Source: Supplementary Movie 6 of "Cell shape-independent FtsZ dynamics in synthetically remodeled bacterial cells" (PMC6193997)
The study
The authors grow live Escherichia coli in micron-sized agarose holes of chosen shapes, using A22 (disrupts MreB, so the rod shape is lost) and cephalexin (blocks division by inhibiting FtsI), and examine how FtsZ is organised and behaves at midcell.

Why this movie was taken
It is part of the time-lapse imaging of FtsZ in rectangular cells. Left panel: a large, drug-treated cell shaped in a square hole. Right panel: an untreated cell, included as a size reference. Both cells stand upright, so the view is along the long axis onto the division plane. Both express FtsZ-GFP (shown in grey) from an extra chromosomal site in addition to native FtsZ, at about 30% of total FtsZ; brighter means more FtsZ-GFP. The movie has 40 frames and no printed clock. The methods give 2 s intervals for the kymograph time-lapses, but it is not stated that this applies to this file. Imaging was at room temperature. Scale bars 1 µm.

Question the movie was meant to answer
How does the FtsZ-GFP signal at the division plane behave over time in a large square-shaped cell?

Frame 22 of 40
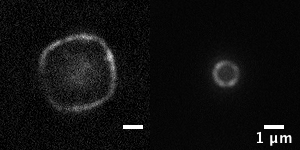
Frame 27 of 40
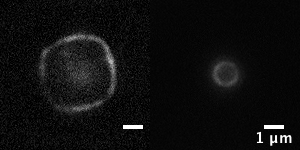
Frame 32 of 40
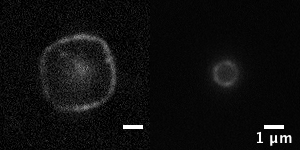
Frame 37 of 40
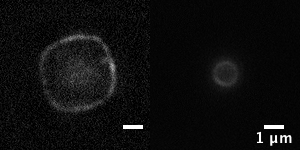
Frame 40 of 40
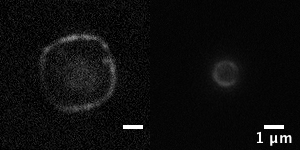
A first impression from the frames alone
FtsZ ends as an inward spur or hook where two parts of the band no longer line up. Seen: from about frame 28 the FtsZ signal at the cluster site sits slightly inside the line of the band. In frames 31-34 the band coming from the corner seems to run into this inner spot, while the rest of the flank band lies a little further out. By frames 38-40 it is a compact patch, then a short inward hook beside a near-break. Inference: the band may be an open turn whose two ends overlap or are offset along the long axis (a lock-washer or short helix), with the hook as a free end in projection. Other readings are a bundle peeling off the membrane, a local membrane fold, or a residual aggregate exposed as the band thins. Neither the background nor a closed Z-ring model predicts an inward FtsZ structure in a cell whose FtsI is blocked.

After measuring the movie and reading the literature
Division-protein cluster ends as an inward hook
In one drug-treated square E. coli cell, a stationary bright spot in the band of the division protein FtsZ ends, late in the movie, as a hook reaching roughly 0.4 µm into the cell, next to a thinning gap in the band; why it forms was not tested.

What could not be tested comes first. This is one cell in one focal plane, without a membrane dye or z-stack, so the cause of the hook is open. A planned balance of FtsZ between band and hook crashed, and no calls remained to rerun it.

FtsZ normally lies as a thin band on the inner membrane at midcell. In this standing, drug-treated square cell one cluster on the right flank stays put. The hook there is real. I straightened the band and compared the site with the rest of the perimeter. In 13 of 13 frames from 28 to 40 the strongest signal just inside the band is at this site. After allowing for local brightness, the inner signal there is 13 in frames 17-24 and 39 in 37-40; elsewhere the SD is about 2.5 and the maximum 6.6. By the end it reaches about 450 nm inward, with unchanged band width. On its corner side the band falls to 26% of its start, against 53% for the rest, and lies about 70 nm inward, against about 20 nm past the hook.

Some measurements cut the other way. The site does not stand out in frames 1-16. The inner excess falls from 167 to 78 and then rises to 217, so it ends only 1.3 times higher than it began. In 29-32 signal inside the cell rises generally, which hints at a focus fluctuation, and the offset then barely exceeds that elsewhere.

I favour a short FtsZ bundle projecting from a persistent cluster (about 45%), over a membrane fold (25%) or a focus effect (15%). The first reader's lock-washer (8%) is a poor fit by itself: an axially offset end would stay on the wall and, viewed end-on, project onto the band. The near-break is seen; a helix is not shown.

By eye only, inward projections appear in 2 of 5 other movies opened (4 and 10). None of the five shows one forming.

The source paper reports immobile bright spots, internal spots in hearts and internal chains in over-grown cells. Fig. 4a probably plots this cell and shows the static streak fading, but its narrow perimeter line would largely miss a radial hook. Helical or slightly helical rings are known. What is left as new is a single example of an immobile spot ending as an inward hook. Time-lapse z-stacks with a membrane dye would decide.

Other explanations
1. FtsZ-coated membrane fold or local dimple, about 25%. For: the corner-side band moves inward over roughly 0.8 µm from frames 13-20 on. Against: FtsI is blocked and a 450 nm one-sided fold would be large. No membrane marker; untested.

2. Out-of-plane FtsZ, focus or tilt change, about 15%. For: no z-stack; frames 29-32 show a general rise inside the cell; the left wall fades and its line moves outward by up to 1.6 px before shift removal. Against: band width constant; no other perimeter position gains comparably.

3. Open turn or lock-washer with offset ends, about 8%. For: near-break with about 50 nm offset between sides. Against: with near-vertical walls an axially offset end stays on the wall and projects onto the band, so by itself it does not predict a hook 450 nm inside. Axial position not recorded; untested.

4. Inert aggregate exposed as the band thins, about 7%. For: stationary, bright immobile spots are reported, and inner excess at the start (167) is close to that at the end (217). Against: the excess rises from 78 to 217 after frame 16 while the rest bleaches.

5. Noise or lateral drift: excluded as the cause of the spur.

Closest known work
Nearest: PMC6193997 (opened, the source). Same protein, drugs and cells; immobile bright FtsZ spots in square cells, internal spots in hearts, internal chains in giant cells. Left as new: one cell in which an immobile band spot ends as an inward hook beside a gap.

PMC2938336 (opened in passages): PALM of fixed E. coli, compressed helical Z-rings with band separations of 50-400 nm, modelled along the inner membrane. Bears on the lock-washer; no inward hook in the passages read.

PMC4383033 (opened in passages): cryotomography of closed rings with slight helicity; FtsZ lacking its FtsA-binding helix appears throughout the cytoplasm. No hook in tethered FtsZ in the passages read.

PMC8175707 (search listing only, not opened): FtsZ deforms lipid tubes in vitro; bears on the fold.

Six searches gave no title or abstract opening reporting an inward FtsZ hook at a stationary cluster; this is a limited search.

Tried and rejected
Lateral drift, repeated frames and band widening as causes of the spur: rejected. Onset at frame 28: rejected, the site stands out from frames 17-24. Presence from frame 1: cannot be claimed, the site does not exceed other positions in 1-8 or 9-16. Steady growth: rejected, reach and inner excess both fall and rise. Passive exposure: disfavoured, not excluded. Not done: mass balance (a check crashed before it; a check failed on import and was replaced by), and measurement of the other movies.

